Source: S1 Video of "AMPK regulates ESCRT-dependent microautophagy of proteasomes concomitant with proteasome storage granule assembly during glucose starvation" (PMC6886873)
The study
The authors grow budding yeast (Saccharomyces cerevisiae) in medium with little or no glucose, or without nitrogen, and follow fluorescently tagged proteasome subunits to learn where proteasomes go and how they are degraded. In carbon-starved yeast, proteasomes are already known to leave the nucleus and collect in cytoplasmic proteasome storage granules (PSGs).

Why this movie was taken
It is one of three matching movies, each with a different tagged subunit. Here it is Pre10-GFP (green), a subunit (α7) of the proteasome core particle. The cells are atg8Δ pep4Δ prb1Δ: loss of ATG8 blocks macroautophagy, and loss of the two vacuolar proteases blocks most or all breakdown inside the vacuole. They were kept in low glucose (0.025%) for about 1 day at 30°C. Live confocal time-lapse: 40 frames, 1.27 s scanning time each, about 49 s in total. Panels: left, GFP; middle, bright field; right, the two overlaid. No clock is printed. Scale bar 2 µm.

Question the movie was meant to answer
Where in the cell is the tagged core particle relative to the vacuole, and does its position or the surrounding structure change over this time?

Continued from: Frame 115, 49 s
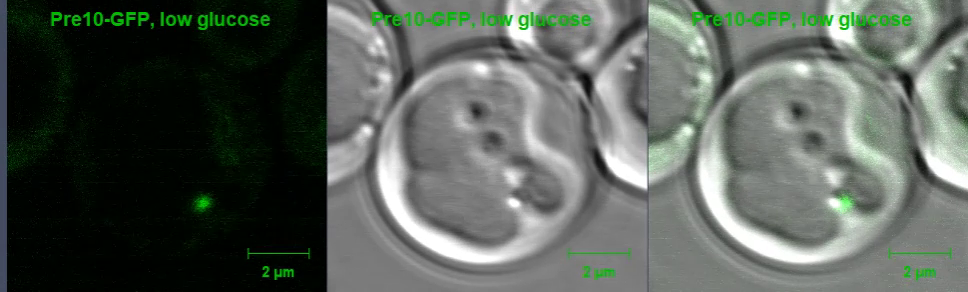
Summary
In glucose-starved yeast, proteasomes leave the nucleus; some are stored in reversible PSGs, others destroyed in the vacuole. With Atg8 absent, uptake would probably require direct vacuolar engulfment, and without Pep4 and Prb1 the cargo should persist.

From 0 to 49 s, this cell keeps its Pre10-GFP core particles in one focus, at a fold between the main vacuole and a small lobe. The focus and the neighbouring refractile granule stay paired; they wander by up to 0.2 µm, mostly between 22 and 30 s, and end about 0.1 µm from the start. A dimmer patch in the bay beside the vacuole stays brighter than the surrounding cytoplasm, probably a nucleus that retains some core particles. Focus and patch fade steadily to about half, and neighbouring cells fade too, so bleaching is the likely cause.

The vacuole flexes throughout. Its far margin is creased from the first scan, sharpens irregularly, is flattest around 26–30 s and is most deeply notched at 46–48 s. The small lobe rounds and flattens, while two lumenal bodies about 1 µm apart jostle within limits.

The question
The movie answers this partly. In this optical section the core particles lie at the vacuole's boundary, beside a deep fold, not free in the lumen (0, 9, 20, 33 and 49 s). Their position hardly changes. The lobe's dark border arches over the focus, and the cup beneath it stays open to a strip of cytoplasm. The surrounding membrane does move: the lobe goes from wedge-shaped at 0 s to rounder at 20 and 33 s, and oval at 49 s. None of this visibly closes around the focus or carries it inward.

That outline favours a PSG in an open invagination of the vacuole. It could be a stable cleft or an early or stalled microautophagic event. Without a membrane marker, other planes or a longer recording, the movie cannot decide.

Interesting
1. The vacuole creases at one site opposite the focus (sharp at 8, 14, 22 and 46–48 s), and a boundary running about 1 µm into the lumen stays there even when the margin is nearly flat. This could be slack membrane over a lasting fold, or a contact between lobes. I am confident that the boundary persists, but unsure what it is. Fast z-stacks with Vph1-mCherry and contact-site markers, with osmotic shifts to change membrane slack, would test this.

2. The core-particle focus stays paired with a refractile granule about 0.3 µm away as both shift slightly. In the companion movies, the Rpn5-GFP and Rpn2-GFP foci also lie within about 0.3 µm of a refractile granule at the vacuole's edge. If the granules are lipid droplets, starvation may bring PSGs and droplets to the same vacuolar site. The pairing is clear in these three cells, but binding is a guess. Label droplets with Erg6-mCherry, score many cells against chance, and repeat in droplet-free mutants.

3. Two small lumenal bodies remain confined and lack visible Pre10-GFP, although macroautophagy is blocked. They could be undegraded microautophagic cargo, since protease-deficient cells in low glucose for four days hold intralumenal vesicles as well as autophagic bodies [PMC12096180], or cytoplasmic protrusions seen in section. Confidence is low, and acidity may dim GFP. Electron tomography, a pH-resistant tag and ESCRT mutants would help.

